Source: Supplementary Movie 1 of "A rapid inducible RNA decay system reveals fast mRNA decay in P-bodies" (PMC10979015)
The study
The authors build a system to target a chosen mRNA on demand. Rapamycin joins two proteins: FRB fused to the C-terminus of the RNA decay factor SMG7, and FKBP-HaloTag-tdMCP, which binds MS2 stem loops (MBS) in the mRNA. They use it to study where and how fast mRNA is handled in cells.

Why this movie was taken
To follow the tagged mRNA live after rapamycin induction. The cells are immortalized mouse embryonic fibroblasts with 24 MBS in the 3' untranslated region of the endogenous beta-actin gene (ACTB-MBS), stably carrying the doxycycline-inducible system. Single panel, one cell. Magenta: FKBP-HaloTag-tdMCP labelled with a far-red Halo dye (JF646 or JFX646); it reports the MS2-binding protein, bound to mRNA or not, and the construct includes a nuclear localization signal. Low laser power; one frame every 5 min for 2 h (25 frames; clock in h:min). Exact time of rapamycin addition relative to 00:00 is not stated. Scale bar 5 µm.

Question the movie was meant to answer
Does the distribution of the magenta signal in the cell change over time after induction, and if so where and when?

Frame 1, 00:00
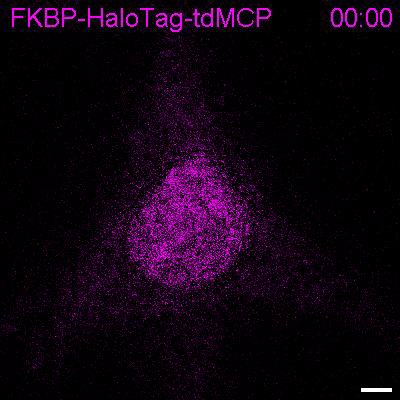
This fibroblast is making beta-actin mRNA with 24 MS2 stem loops in its 3' untranslated region, and FKBP-HaloTag-tdMCP binds those loops as the mRNA is made and can travel out with it. In other work, SMG7 acts in nonsense-mediated decay: it is recruited by phosphorylated UPF1 and brings in the CCR4-NOT deadenylase, and it can concentrate in P-bodies. Rapamycin bridges FKBP to FRB, so SMG7 should be delivered to beta-actin mRNA without the usual decay trigger. SMG7 and the RNA are unlabelled here, so the movie can show only where the MS2-binding protein goes.

At this point most of the protein is in the nucleus, which stands out strongly from a faint cytoplasm that reaches into three broad extensions of the cell. The nuclear localization signal explains this: importins return unbound tdMCP to the nucleus, and the dim cytoplasmic pool is probably a mix of mRNA-bound and free protein. The nuclear signal is uneven, but at this low laser power I can't assign any patch to a transcription site or nucleolus. No distinct cytoplasmic foci are visible, so there is no sign yet of the protein gathering in granules. Single mRNAs would probably be lost in the noise. Because the time of rapamycin addition is unknown, this is a starting state, not necessarily an untreated one.

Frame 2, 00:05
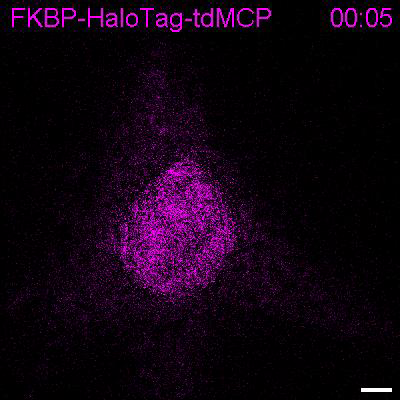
The MS2-binding protein is still divided as before, with import holding most of it in the nucleus and only a dim pool in the cytoplasm, so five minutes brought no large redistribution. The nucleus has moved by about 2 µm and its outline is slightly altered. The extensions shifted in roughly the same direction, so this could be the fibroblast creeping or the sample drifting, and it says nothing about mRNA handling. The nuclear pattern is grainy and only partly kept between the two frames, so single patches still cannot be assigned.

In the extension beyond the nucleus's narrow end, three faint flecks stand above the cytoplasmic haze, where nothing as distinct was present at 00:00. They could be the first clusters of tdMCP-bound mRNA, perhaps gathering where SMG7 is concentrated, but they are weak. I would call them granules only if they persist or brighten in later frames.

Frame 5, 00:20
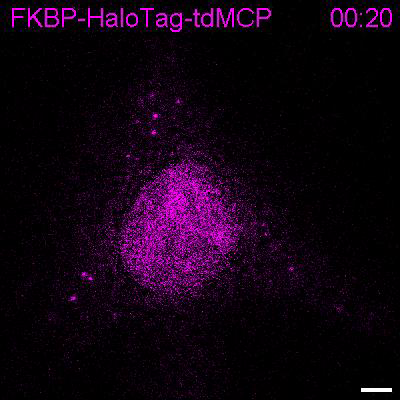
The MS2-binding protein has gathered into distinct cytoplasmic granules. They appeared together between 00:05 and 00:10 in all three broad extensions and have persisted, which supports reading the earlier faint flecks as precursors: one lay within 0.4 µm of a granule seen at 00:10, while the others were 1–2 µm from their nearest and cannot be traced with confidence. Such a fast, cell-wide onset suggests that rapamycin is joining the protein to SMG7 at sites already present, probably P-bodies, rather than that new transcripts are being made and exported. Several granules beyond the nucleus's narrow end first lay in a row, perhaps along a cytoskeletal track.

Their number has not kept rising: about 15 clear granules at 00:10 and 00:15 have become about 11. Fusion, dissolution or movement out of focus could each explain this, and five-minute sampling cannot separate them. The nucleus stays the main store, so only a small fraction has relocated. These granules may hold beta-actin mRNA, but rapamycin could also bring in RNA-free tdMCP, so they don't yet show mRNA recruitment or decay.

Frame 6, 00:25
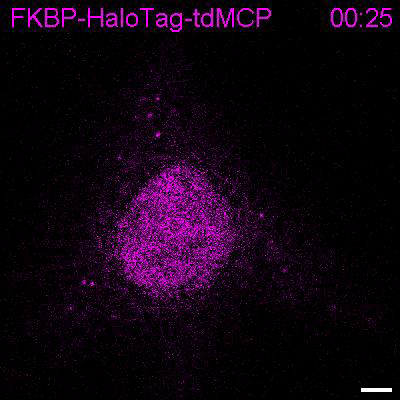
The granules are already becoming fewer: about eight clear ones remain, against eleven at 00:20 and fifteen at 00:10–00:15, so gathering is now being outpaced by loss in this plane. Those that remain stay roughly where they were, as expected if tdMCP is held on lasting cytoplasmic bodies such as P-bodies rather than on briefly clustered mRNAs. The two near the nucleus's broad end remain a pair about 1.3 µm apart, so they have neither fused nor separated. Small groups also persist beyond the narrow end and in the third extension. Most displacements are about 1 µm, similar to the nucleus's own shift, so they need no motor-driven transport, though faster movement between frames could be missed.

Single granules do not all change together: the one beyond the pair has faded, while one beside the nucleus in the third extension now stands out. Drift through focus explains this as well as loss or gain of protein does. The diffuse haze beyond the narrow end has also weakened by about a fifth, while the nucleus is no dimmer than at the start, so bleaching alone does not explain the fall. Most tdMCP is still nuclear, and mRNA decay remains untested.

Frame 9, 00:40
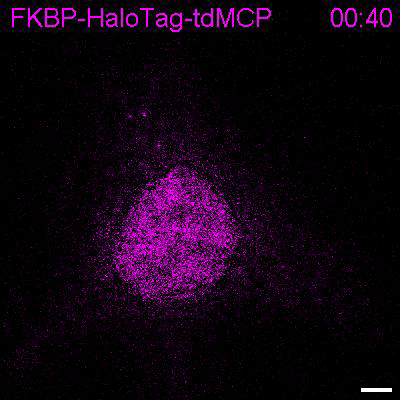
The MS2-binding protein now shows in still fewer cytoplasmic granules, continuing the decline already under way at 00:25. Granules were still distinct in the third extension at 00:30, but by 00:35 those there and beyond the nucleus's broad end had largely gone. Only three stand out now, all beyond the narrow end. Decay of the bound mRNA or release of tdMCP could dissolve them, but movement out of the focal plane could also hide some: one of the three lies close to where a granule was seen at 00:30 but not at 00:35.

The granule nearest the narrow end can probably be followed throughout. It moved almost 2 µm toward a nearly stationary nuclear tip, mostly in the first five minutes, then stayed there and dimmed. It is thus a lasting body with some mobility of its own. Dim areas inside the nucleus are clearer and could be nucleoli. Most tdMCP remains nuclear.

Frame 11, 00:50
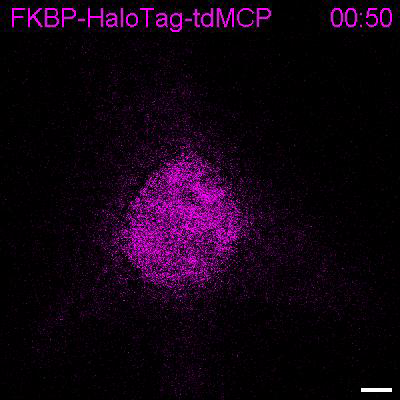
The cytoplasm no longer holds distinct granules of the MS2-binding protein. All three that remained beyond the nucleus's narrow end were lost between 00:40 and 00:45, leaving at most a faint smear near the former pair, and none stands out at 00:50. The nucleus is now about 15% brighter than at 00:00, which argues against bleaching. The nuclear edge was at its sharpest so far at 00:45, which makes a focus slip an unlikely cause, though bodies lying above or below that plane could still be missed.

The protein does not seem simply to have spread through the cytoplasm, because the haze beyond the narrow end has fallen by about a third since 00:00 and is no stronger in the other extensions. Import may be reclaiming tdMCP freed from granules and from degraded mRNA, but mRNA loss itself is not seen. Because the rapamycin bridge is normally very stable, RNA-free tdMCP tethered to lasting SMG7 bodies should have remained; its loss would therefore favour RNA-dependent gathering.

By 00:50 the nucleus and cell extensions have shifted together by about 2 µm, probably through drift or cell movement.

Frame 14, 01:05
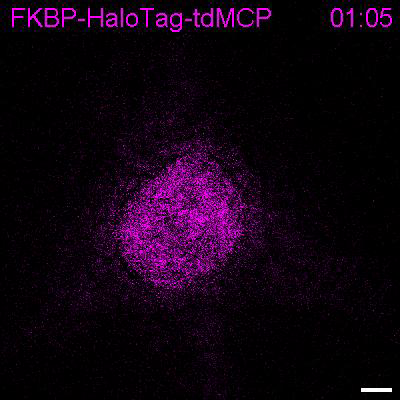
The MS2-binding protein has formed no lasting set of granules between 00:50 and 01:05. One granule did return: it appeared at 00:55 about 4 µm beyond the nucleus's narrow end, was slightly brighter in nearly the same place at 01:00, and had gone by 01:05. Two sightings make noise unlikely, so it was probably a body crossing the focal plane or a short-lived gathering. With the nuclear edge distinct at 00:55 and 01:00, a brief slip of focus no longer explains the general loss well, though a sustained offset still could. The quiet period fits an early burst of gathering followed by loss of the bound mRNA, but with no RNA signal that remains a guess.

Import still keeps most tdMCP in the nucleus. A brighter region there is partly retained from 00:50 to 01:00, so not all of the internal pattern is noise; it may reflect uneven nuclear thickness or tdMCP kept out of nucleoli. By 01:05 the nucleus looks slightly fainter, which focus explains as readily as protein loss. A slender process beyond the broad end has shifted sideways by several micrometres relative to the nucleus, suggesting that the fibroblast is remodelling its edge.

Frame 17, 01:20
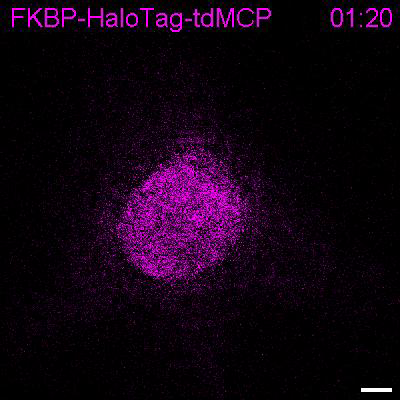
The MS2-binding protein has not regathered: no granule stands out in the cytoplasm from 01:05 to 01:20, so the quiet period has lasted about 35 minutes apart from the single granule at 00:55–01:00. The nuclear edge is well defined at 01:15 and 01:20, which further weakens a brief focus slip as the reason, although a lasting offset remains possible.

Beta-actin transcription probably continues, so newly exported mRNA should still carry tdMCP out. If tethered SMG7 now destroys these mRNAs soon after export, too few would accumulate to form visible granules. Equally, intact mRNAs could be spread singly, below detection here, so the absence of granules does not show the absence of mRNA.

Import still holds most tdMCP in the nucleus. The slight dimming I noted at 01:05 did not continue, so it was probably focus or noise rather than progressive bleaching or protein loss. The nucleus shifted by only about 1 µm.

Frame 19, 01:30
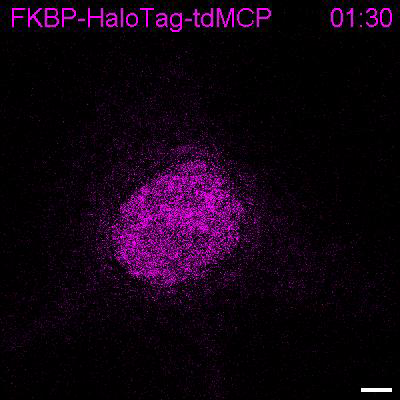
The MS2-binding protein stays out of granules: none stands out in the cytoplasm at 01:25 or 01:30, so the granule-free state has now lasted about 45 minutes apart from the lone granule at 00:55–01:00. The early gathering therefore looks like a transient, at least in this plane. The rapamycin bridge should still be in place, so if SMG7 is still acting on the mRNA, it does so without building visible depots. Whether that reflects rapid decay or mRNAs too scattered to detect remains open.

The nucleus still holds most tdMCP, with no clear loss of brightness, so import continues to dominate. It has moved about 1 µm toward its broad end and its long axis has turned by roughly 10°, so most of the apparent drawing-in of the narrow end is movement and rotation rather than a change in size. A faint band lies just outside that end, separated from the nucleus by a darker gap. It is too diffuse to be a granule, and is probably perinuclear cytoplasm or nuclear signal from another focal depth.

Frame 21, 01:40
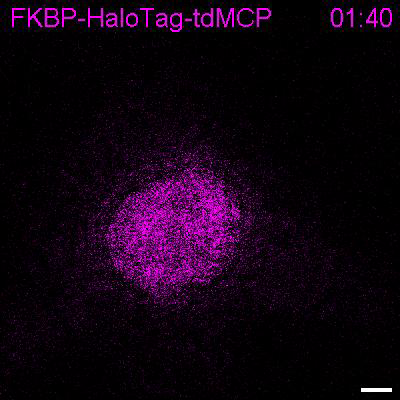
The MS2-binding protein stays out of granules and concentrated in the nucleus. No granule stands out at 01:35 or 01:40, and the sharp nuclear edge at 01:35 makes that frame the better evidence. At 01:40 the edge is softer, so a granule could be missed there.

The nucleus has kept most of its tdMCP long after the granules were lost, so binding to SMG7 has not visibly drained this store. SMG7-FRB may be too scarce to hold much of it in the cytoplasm, or the nuclear localization signal may carry joined complexes back in. With SMG7 unlabelled, both are guesses.

The nucleus has shifted by 1–2 µm toward its broad end, through drift or cell movement. The faint band outside its narrow end at 01:30 was gone by 01:35, and only diffuse haze lies there at 01:40, so it was not a lasting accumulation. The internal pattern is partly kept from frame to frame, so some of its dim areas may be real structures such as nucleoli.

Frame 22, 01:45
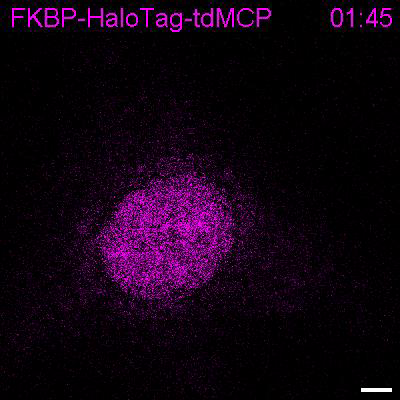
The MS2-binding protein is still mostly nuclear, and the cytoplasm has not rebuilt the granules seen early in the movie. The nuclear edge is only slightly better defined than at 01:40, so a dim granule could still be missed. A few faint, soft patches lie in the cytoplasm within about 2–3 µm of the nucleus. They barely exceed the haze and have no clear counterparts at 01:40, so I wouldn't read them as renewed gathering unless they persist.

The nucleus has shifted by a further 1–1.5 µm and its narrow end looks blunter, but it is no rounder overall: it keeps the same elongation and orientation. Movement plus a small change of optical slice could explain the blunter tip. Its brightness is largely kept, so the tdMCP pool has not been visibly depleted. That fits SMG7 directing loss of the bound mRNA while sparing the binding protein, which importins could then recycle, but neither mRNA loss nor recycling is measured here.

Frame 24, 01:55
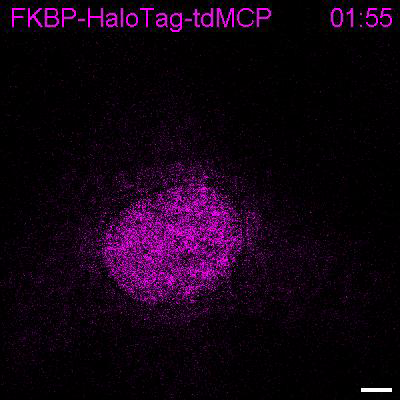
The MS2-binding protein remains mostly nuclear, with no granule rebuilt by 01:50 or 01:55. The soft patches near the nucleus at 01:45 did not persist as discrete bodies, so they give no support for renewed gathering. The granule-free state has now lasted about 70 minutes in this plane, apart from the lone granule at 00:55–01:00. A lasting loss of the granules is therefore more likely than a brief lull, though a sustained focus offset is still possible.

Diffuse haze hugs one side of the nucleus through all three frames, beyond a thin darker gap. It is probably thicker perinuclear cytoplasm holding dilute tdMCP, free or on scattered mRNAs, rather than a depot.

Nuclear brightness is largely kept while the nucleus shifts by 1–1.5 µm and becomes slightly more elongated, so import still maintains the main tdMCP pool. Whether SMG7 is still removing exported beta-actin mRNA cannot be read from this protein signal.

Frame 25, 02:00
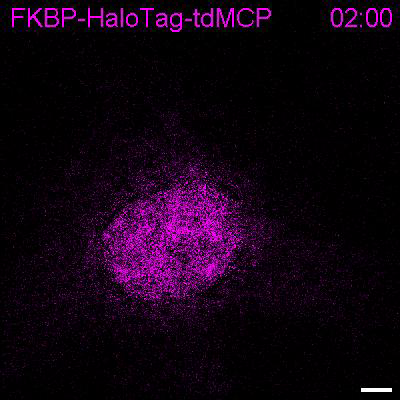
The MS2-binding protein ends the two hours mostly nuclear, with no distinct granule rebuilt at 02:00. A soft, faint patch about 8 µm beyond the nucleus barely exceeds the haze, and with no later frame to test it, I wouldn't call it gathering.

One dim area inside the nucleus keeps its place from 01:55 to 02:00, so the internal pattern is not all noise. It may be a nucleolus that tdMCP enters poorly.

Over the whole movie, a small fraction of the protein gathered in cytoplasmic granules between 00:05 and 00:10, thinned out steadily from 00:20 and was lost by 00:45, apart from one granule at 00:55–01:00. Meanwhile the haze beyond the narrow end roughly halved and the nucleus gained rather than lost signal, so import may have reclaimed freed protein. This sequence fits SMG7 drawing beta-actin mRNA into P-bodies, followed by its decay and the release of tdMCP. In another low-power cell of this study with labelled DDX6, tdMCP likewise gathers on P-bodies and leaves within the hour while the P-bodies stay. Showing that the RNA itself decays still needs labelled RNA.

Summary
In this fibroblast, FKBP-HaloTag-tdMCP binds the MS2 loops of beta-actin mRNA and can leave the nucleus with it, while importins return free protein. Rapamycin should join tdMCP to SMG7-FRB, whose known partners include the CCR4-NOT deadenylase (PMC8233366). At 00:00 most protein was nuclear, with a faint, diffuse cytoplasmic pool. Three weak flecks appeared at 00:05, and by 00:10 a small fraction had gathered into about 15 clear granules in all three cell extensions. They thinned steadily from 00:20, about eight remaining at 00:25 and three at 00:40, and none stood out by 00:45. One granule reappeared beyond the nucleus's narrow end at 00:55–01:00; no lasting set returned by 02:00. The nucleus kept most of the protein and became about 10–15% brighter, while the haze beyond its narrow end roughly halved. The sequence fits brief recruitment of mRNA to SMG7-containing sites, probably P-bodies, then mRNA decay, release of tdMCP and its return to the nucleus. Only tdMCP was visible here, so sites, decay and release are inferred. The study's companion movie with labelled DDX6, also at low laser power, supports the site: tdMCP gathers on P-bodies already present, peaks at about 10–20 min and is largely gone by 1 h, while the P-bodies remain.

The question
Yes, the distribution changes, but mainly in a small cytoplasmic fraction. Protein that is diffuse at 00:00, with only weak flecks at 00:05, appears in granules from 00:10 beyond the nucleus's narrow end, near its broad end and in the third extension. They are fewer from 00:20, down to three at 00:40 and absent from 00:45, apart from one at 00:55–01:00. The nuclear edge was sharp at 00:45, so a brief focus slip does not explain the loss; a sustained offset is not fully excluded. The nucleus remains the main store throughout. The movie answers where and when clearly for this cell and imaged plane, to within five minutes for onset and loss. It answers only partly whether this is an induced response of the mRNA, because rapamycin timing is unknown and there is no RNA signal. In the study's movie without rapamycin, tdMCP did not gather on P-bodies, but that cell was also treated with arsenite, so it is not a plain untreated control.

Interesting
1. The granules were transient, although the rapamycin bridge is normally very stable. Gathering may therefore require intact mRNA and end as it decays. P-body dissolution is unlikely to be the cause, since DDX6 bodies outlast the tdMCP signal in the companion low-power cell. In the companion cell imaged at high laser power, however, tdMCP stayed on P-bodies for the full two hours, so illumination may slow clearance. I am fairly confident of the loss here, but not of its cause. Z-stacks with labelled RNA, plus a decay-deficient SMG7, would test this.

2. The diffuse cytoplasmic protein beyond the narrow end fell by about a fifth by 00:25 and roughly halved by 01:05, while the nucleus brightened. Less mRNA could be holding tdMCP outside the nucleus, letting import reclaim it. Uniform bleaching does not fit, but focus or cell thinning could contribute, and the third extension fell much less, so confidence is moderate to low. Whole-cell cytoplasm-to-nucleus ratios with single-molecule FISH, compared with cells lacking MS2 loops, would test it.

3. The nucleus lost its tapered tip and turned, its long axis rotating by roughly 30–40° from about 01:00 to the end, and became slightly more elongated rather than rounder. Falling actin mRNA seems unlikely to act so fast, as actin protein is long-lived; cell movement, edge remodelling or rapamycin's inhibition of mTOR are alternatives. The turn is fairly certain, its cause unknown. Three-dimensional imaging with a non-immunosuppressive rapalog and an FRB-only control could separate these.

